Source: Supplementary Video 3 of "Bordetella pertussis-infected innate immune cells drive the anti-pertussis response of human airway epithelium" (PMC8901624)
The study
The authors grow primary human bronchial/tracheal epithelial cells at an air-liquid interface for 6-8 weeks, giving a layered culture with ciliated and mucus-producing cells. They expose it to live B. pertussis, the whooping cough bacterium, and study barrier function, transport over the surface, gene expression and secreted immune factors.

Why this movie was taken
It is the bead-tracking recording of a culture exposed for 22 h to B. pertussis strain Bp1 at 100 bacteria per seeded cell (MOI 100); a separate movie shows a mock-treated culture. Fluorescent beads (1.7-2.2 µm) in PBS were placed on the apical surface, left to settle for 10 min, and excess liquid was removed. Single panel, Y5 fluorescence channel, shown white on black; the beads are the only label, and cells, cilia and bacteria are not labelled. Recorded at 37 °C, one field of view from the insert edge. The methods give 30 s and 149 frames per recording; this file has 48 frames, so its exact frame interval is uncertain. Scale bar 100 µm.

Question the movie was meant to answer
How, if at all, do beads move over the surface of the epithelium after exposure to the bacterium?

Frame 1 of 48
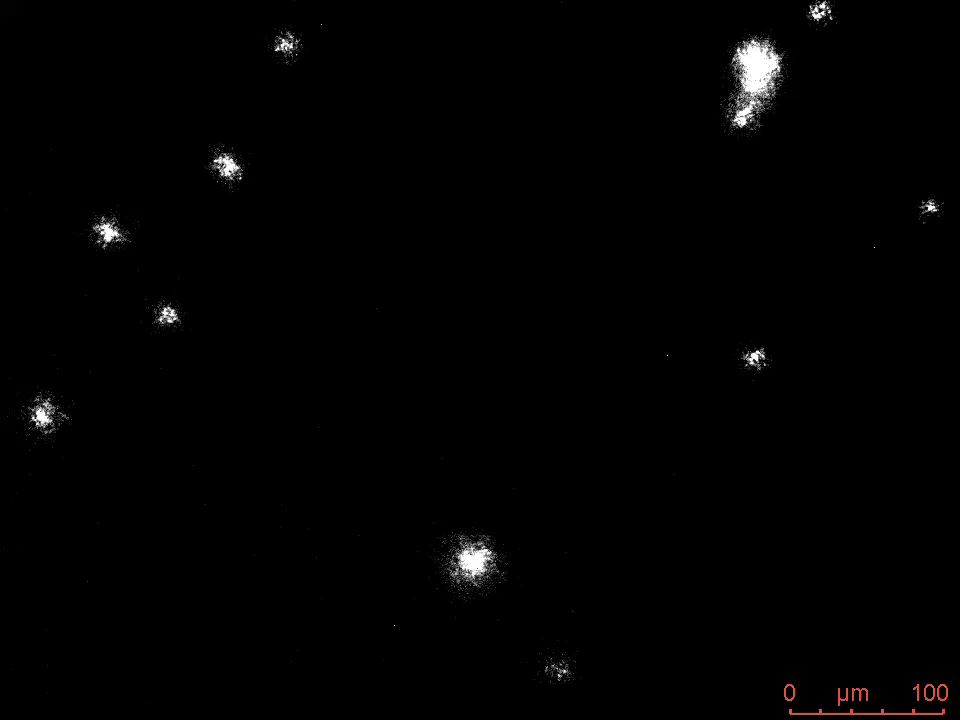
This airway epithelium normally cleans itself. Ciliated cells beat in a thin periciliary liquid, their tips push the mucus secreted by neighbouring goblet-type cells, and anything resting on that layer is carried along. Transport needs beating cilia, coordinated direction between cells, and mucus hydrated enough to slide. *B. pertussis* could disturb each of these. It is known to attach to ciliated cells, although in one human nasal culture most bacteria stayed in the mucus (PMC12403849); its tracheal cytotoxin together with endotoxin drives loss of ciliated cells (PMC7873972); and adenylate cyclase toxin raises mucin secretion (PMC8396599). After 22 h with Bp1, the beads ask whether net surface transport survives; they report the sum of these processes, not which one fails.

At the start, the epithelium carries a sparse load: ten separate bead signals and one larger, two-lobed cluster about 60 µm long, probably beads stuck together or held in mucus, across a field about 600 µm wide. The separate signals spread to roughly 12-40 µm, far wider than a 2 µm bead, so scatter, defocus or small clumps prevent counting single beads. None is drawn into a long streak, but with unknown exposure this cannot separate still beads from moving ones. Cells, cilia and bacteria are unseen, so whether the surface is transporting remains open until positions can be compared.

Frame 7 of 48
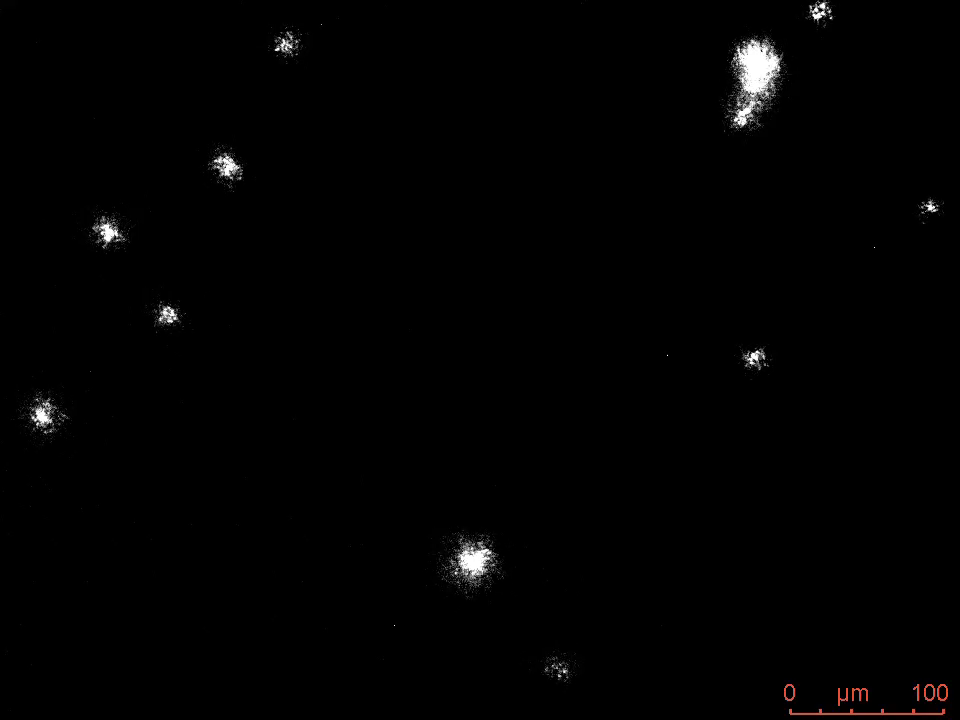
The exposed epithelium is not carrying its load: over these frames, every bead signal stays where it was, from the isolated ones to the two-lobed cluster, with no shared drift, swirl or visible back-and-forth shift. The interval is probably about 1.2 s, because the mock-treated bead recording of the same study also has 48 frames and its clock advances 0.206 s per frame; it would be about 4 s if this file spans 30 s. In that mock culture, beads travel at roughly 100-150 µm/s in nearly parallel paths, so the same transport here would have carried every signal over 100 µm. The cluster also keeps its shape, so nothing visibly shears or pulls it apart. Only the grain within each halo flickers, which is probably detector noise.

Because distant beads are all equally still, a single local snag is unlikely. Cilia may be lost, stalled or fouled by bacteria, or they may still beat beneath thick, poorly hydrated mucus that holds the beads. Uncoordinated beating is also possible. The recording cannot choose between these. The contrast with the mock culture fits an effect of Bp1, but one field of each cannot prove it.

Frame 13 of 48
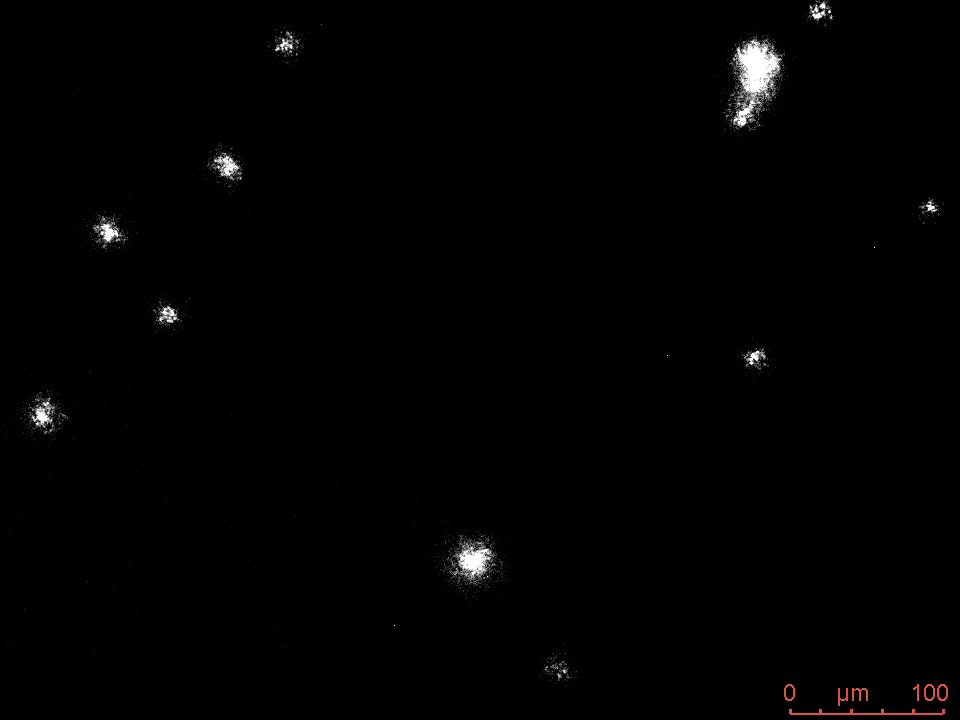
The epithelium still moves nothing: every bead signal and the two-lobed cluster hold their positions through frame 13, probably about 2.5 s into the recording, with little more than grain-level flicker. No centre has shifted by as much as 1 µm, so net transport is slower than about 0.4 µm/s, or about 0.1 µm/s if the file spans 30 s. This continued stillness weakens the idea of a brief pause between bursts of transport, although slow creep remains possible.

Either the cilia under the beads are inactive or lost, or a stiff mucus layer is shielding the beads from ciliary motion. Adhesion to the cell surface could hold them too. The lack of visible jostling favours these over vigorous beating directly against the beads only weakly, because the frames are too slow to follow single ciliary strokes. Thermal wandering of a free 2 µm bead over so short a time would be only 1-2 µm and partly hidden by these broad halos, so the beads cannot yet be called firmly bound.

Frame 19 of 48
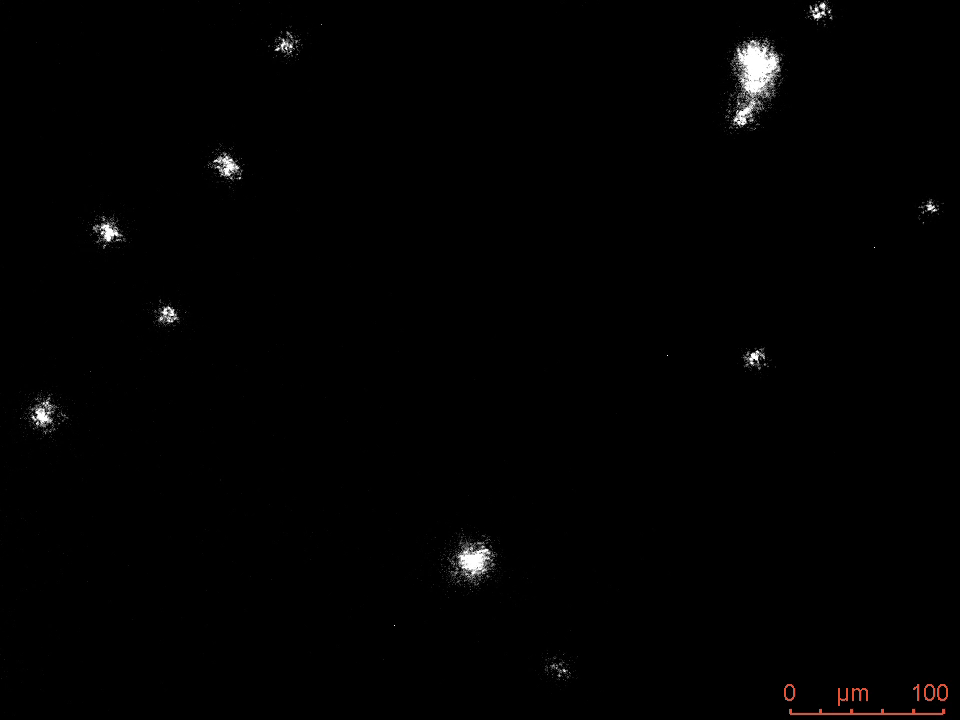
The epithelium's surface remains stalled: every bead signal and the two-lobed cluster stay in place through frame 19, with no drift or change in spacing. With every shift since the start below 1 µm, net transport is under about 0.3 µm/s if frames are 0.2 s apart, as in the mock recording, or 0.1 µm/s if the file spans 30 s. This tightens the earlier limit and leaves little room for even slow mucus creep.

The halos thin, and they do so abruptly: all signals across the field dim together between frames 18 and 19, by about a tenth in most and less in the saturated cluster, after a slow loss of about the same size. Beads sinking into mucus, or cells taking them up, would not be synchronised over hundreds of µm. A step in illumination or video processing is more likely, so the dimming says nothing about the epithelium.

The scattered beads probably rest over a mixture of ciliated and secretory cells, so chance landing on non-ciliated cells is a poor explanation for all of them, unless removing the liquid left only held beads. A continuous, stuck mucus sheet or widespread ciliary failure fits better. The field is near the insert edge, however, where mucus can collect, so the centre of the culture might behave differently.

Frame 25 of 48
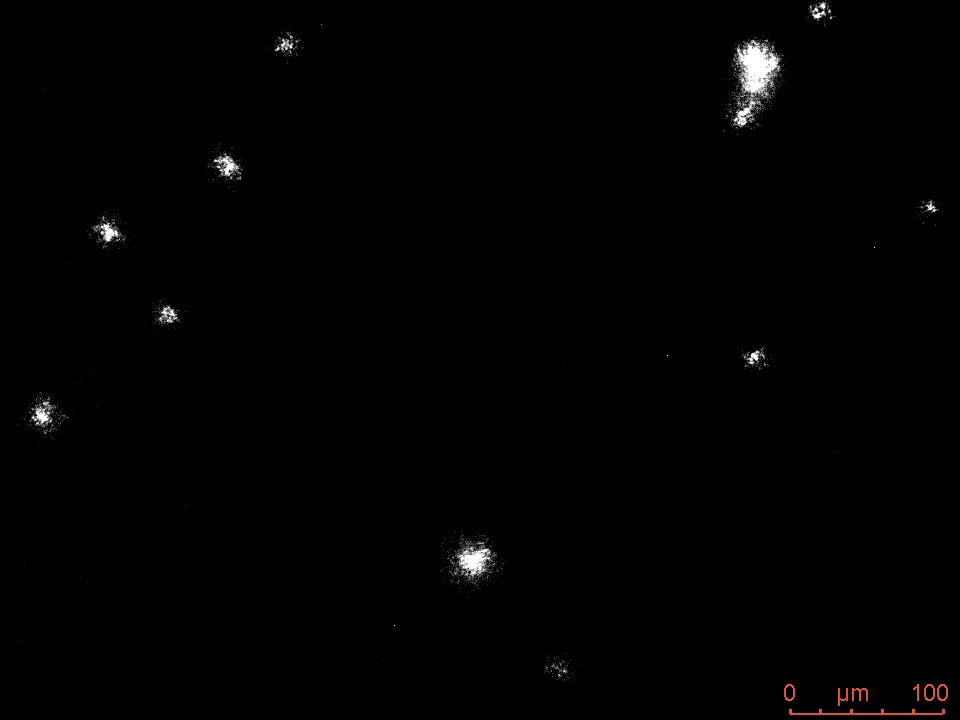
The epithelium still shows no net clearance: every bead signal and the two-lobed cluster keep their places and spacing through frame 25. Transport since the start must be below about 0.2 µm/s at the mock recording's frame interval, or 0.07 µm/s if the file spans 30 s. The coarse bright texture inside the signals also persists, so any clumps are probably not rolling or rearranging, as they might in loose, sheared mucus. The field-wide dimming finishes its step at about frame 20 and then slows to a gentle loss, with the centres unmoved; the gentle part could be bleaching.

Still beads do not have to mean still cilia. Airway cilia typically beat at roughly 5-15 Hz, faster than these frames can follow, so small bead oscillations could blur into the halos. In a human airway model given tracheal cytotoxin and endotoxin for 24 h, beads were trapped in mucus and only oscillated about one point although functional cilia remained (PMC7873972). The same could be happening here: cilia beating beneath a stuck mucus layer without moving it. Stalled or lost cilia explain the arrest equally well.

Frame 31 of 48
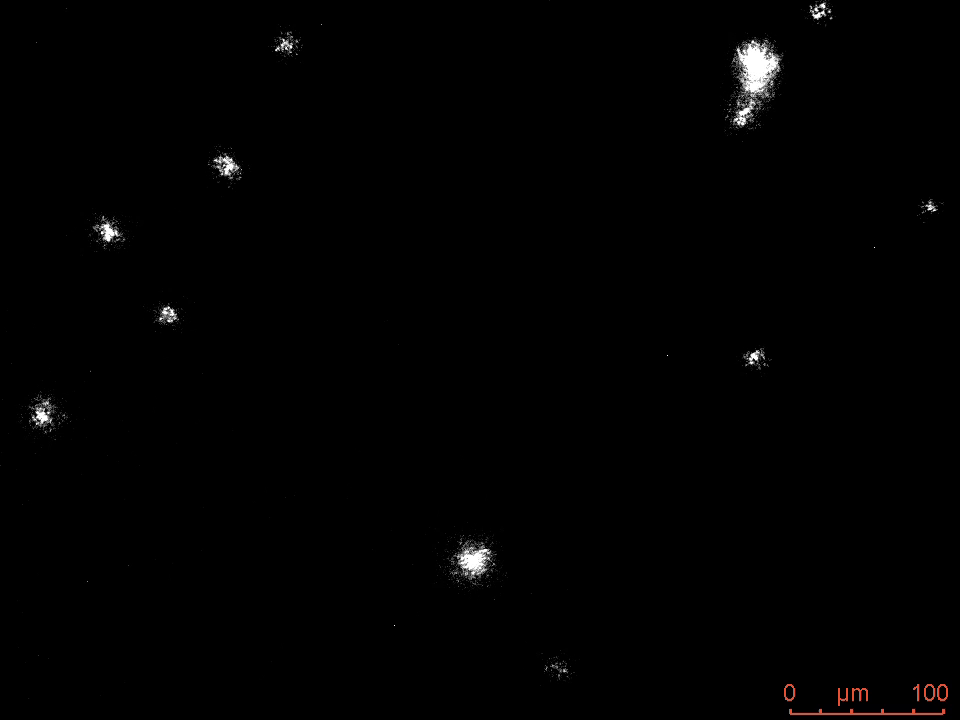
The epithelium remains stalled through frame 31: no bead signal shifts by as much as 1 µm and the two-lobed cluster keeps its outline, while all signals dim a little further without moving. Net transport since the start is below about 0.16 µm/s at the mock recording's frame interval, or 0.05 µm/s if the file spans 30 s. Small signals and the large cluster are equally fixed, so the arrest does not seem to depend on how heavy or broad the load is.

The preparation bears on the cause. The beads came in PBS, which should have wetted the surface for 10 min, so simple drying of mucus is a less comfortable explanation, although dense, cell-attached mucus can swell slowly. Extra secretion is a real candidate at this time: human bronchial layers infected with *B. pertussis* made more MUC5AC and MUC5B by 24 h, through adenylate cyclase toxin (PMC8396599). On the ciliary side, tracheal cytotoxin with endotoxin also extruded cells within 24 h in a human model, yet the surviving cilia beat at near-normal rates (PMC7873972). At 22 h, stuck mucus, fouled cilia and partial loss of ciliated cells therefore all remain plausible; which one applies here is a guess.

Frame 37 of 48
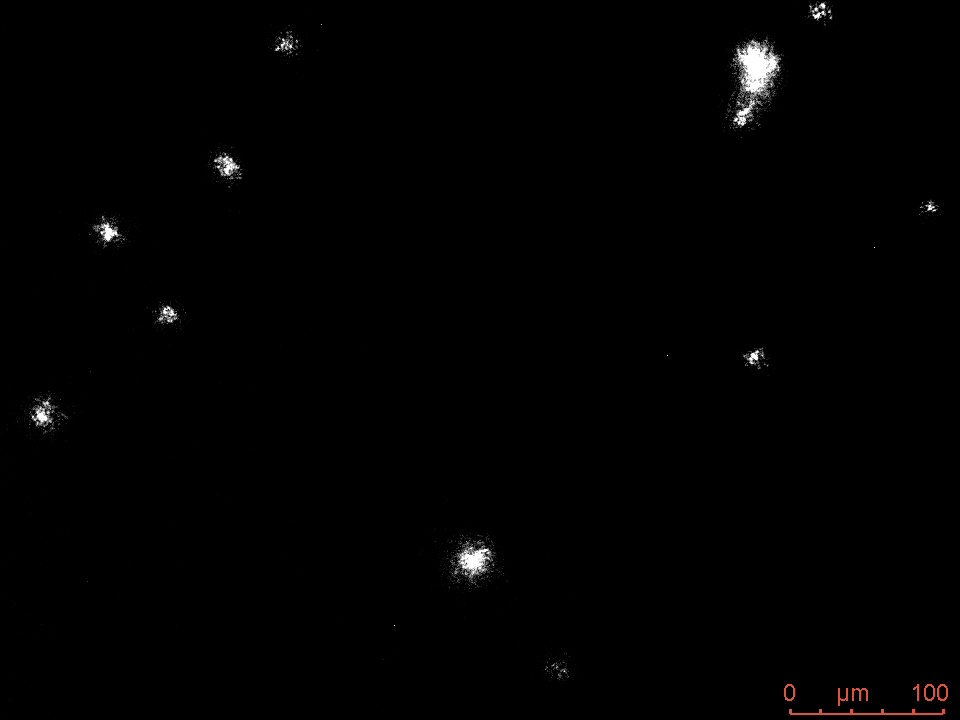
The epithelium still carries nothing: through frame 37 all bead signals and the two-lobed cluster keep their places, and no bead enters or leaves the field. Net transport since the start is now below about 0.13 µm/s at the mock recording's frame interval, or about 0.04 µm/s if the file spans 30 s.

The absence of incoming beads adds evidence. Mucus in round inserts often circulates, so a working stream elsewhere could bring beads through here. In the mock recording, with a similarly sparse load, new beads stream in and cross the field within seconds. None has come here, so loose beads on a moving layer are probably scarce, though their number in the rest of this insert is unknown.

These beads may not be a random sample, because removing the liquid could have taken loose beads and left those held by mucus or cell surfaces. The arrest is therefore firm for retained beads, but less so for the liquid above. If it applies to bacteria too, attached *B. pertussis* would also escape clearance, though none is visible here.

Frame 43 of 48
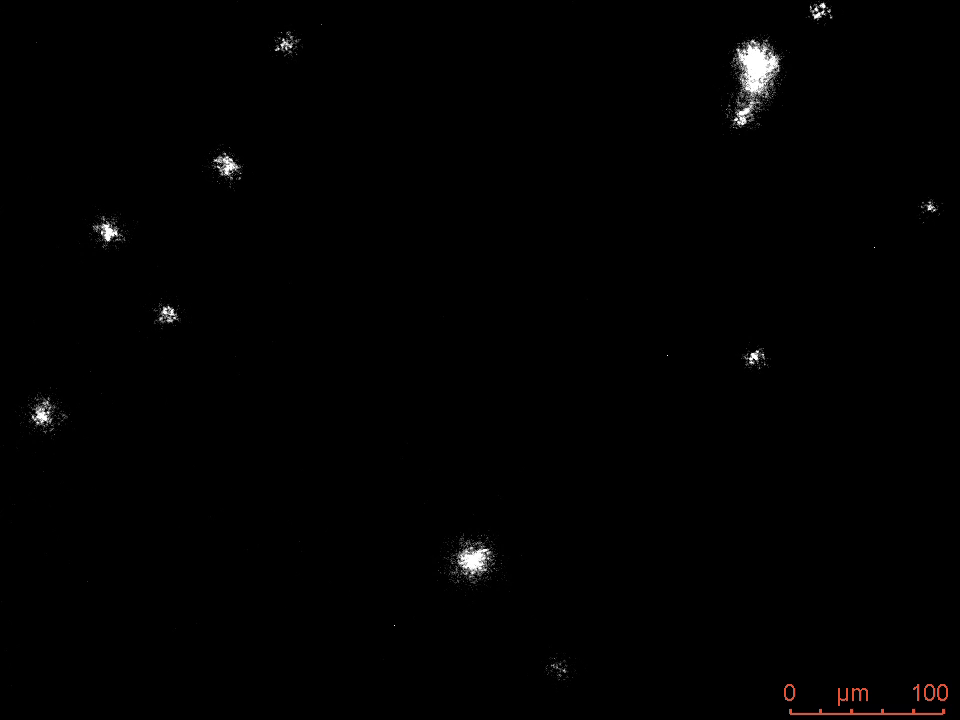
The epithelium still carries nothing through frame 43: every bead signal and the two-lobed cluster hold their places to within 1 µm, while their light goes on fading slightly. Net transport since the start is below about 0.12 µm/s at the mock recording's frame interval, or about 0.04 µm/s if the file spans 30 s.

The longer record makes thermal wandering informative. By now a single 2 µm bead free in watery liquid would typically have diffused about 3 µm, or about 2 µm close to the cells, and farther if the file spans 30 s. The separate signals have each stayed well inside that distance, and none wanders apart from the others, so the retained beads are probably held, for example by a mucus gel or by adhesion to cell surfaces, although large clumps would diffuse less. This makes idle cilia under freely floating beads a less complete explanation: something also seems to grip the load. It does not show whether the cilia beneath still beat, or whether Bp1 caused the grip.

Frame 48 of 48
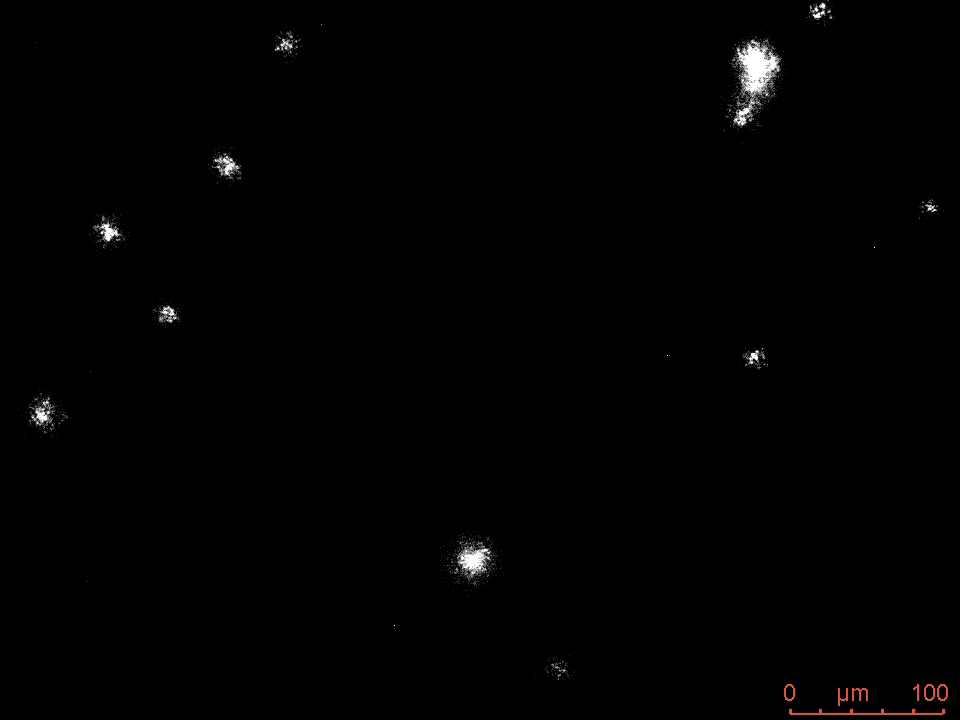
The epithelium ends the recording without clearing anything: through frame 48 every bead signal and the two-lobed cluster hold their places. The separate signals have lost about a third of their displayed light, the faintest about half, without changing position. Net transport over the whole file is below about 0.1 µm/s if it lasts about 10 s like the mock recording, or 0.03 µm/s if it spans 30 s. Beads on the mock culture moved at roughly 100-150 µm/s, about a thousand times faster.

A gel or molecular adhesion is not the only possible grip: with excess liquid removed, surface tension in a thin remaining film could press beads onto mucus or cells.

After 22 h with Bp1, then, this patch of epithelium does not transport its retained beads, whereas the mock culture does. Impaired cilia, immobile mucus, or both would explain this. The pair of recordings fits an effect of Bp1, but replicate cultures are needed to exclude chance differences between inserts or fields. Imaging of cilia at high speed and low noise would show whether they still beat.

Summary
Airway epithelium clears itself when ciliated cells beat in coordination within thin liquid and push hydrated mucus, with its trapped particles, across the surface. In this culture, after 22 h with Bp1, that clearance is absent for the beads that remain. Ten separate bead signals and one two-lobed cluster hold their places and spacing to within 1 µm from frame 1 to frame 48. That is probably about 10 s, because the mock bead recording has the same number of frames and a clock reading 9.7 s, or about 30 s if the file spans the stated recording. There is no drift, swirl or pause-and-restart, and no bead enters or leaves. Net transport is below roughly 0.1 or 0.03 µm/s, respectively, against roughly 100-150 µm/s for beads in the mock culture. The signals dim with their centres fixed, partly in one abrupt, field-wide step around frames 18-20, which points to illumination or video processing, and partly slowly, perhaps by bleaching. Failed cilia, immobile mucus, bead adhesion or a thin film pressing beads down could each contribute; cilia, mucus and bacteria are unseen.

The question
Beads do not move visibly over this exposed epithelium, whereas in the mock-treated recording beads stream across the field in nearly parallel paths. The movie answers clearly whether the retained beads in this field are transported, but only partly answers the wider question. It is one field near the insert edge, removing liquid may have selected held beads, and ciliary beating too fast for these frames could be missed. The contrast with the mock culture fits an effect of *B. pertussis*, but one recording of each cannot establish cause without replicates, nor show whether cilia, mucus or both failed.

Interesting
First, beads hundreds of µm apart are equally still, with no local patch of motion. This could mean a tissue-wide failure or a continuous stuck mucus sheet, rather than patchy damage. In a human airway model treated for 24 h with tracheal cytotoxin and endotoxin, beads were trapped in mucus although functional cilia remained (PMC7873972), so stuck mucus alone could suffice. I am confident of the stillness, but not of the cause. High-speed ciliary imaging with labelled mucus, before and after a gentle wash or mucolytic, would separate these.

Second, the separate signals do not wander, although a single free bead would diffuse about 2-3 µm even in 10 s. Something probably holds them: mucus gel, cell adhesion or surface tension. Confidence is moderate, because clumps diffuse less. Faster, sharper tracking, PEG-coated beads and added liquid would test this.

Third, the two-lobed cluster keeps its outline throughout. It may be beads gathered in a mucus plug, perhaps by transport before recording, or simply beads clumped in suspension. Confidence is low. Mucin staining, imaging during settling and checking the bead stock would distinguish them.

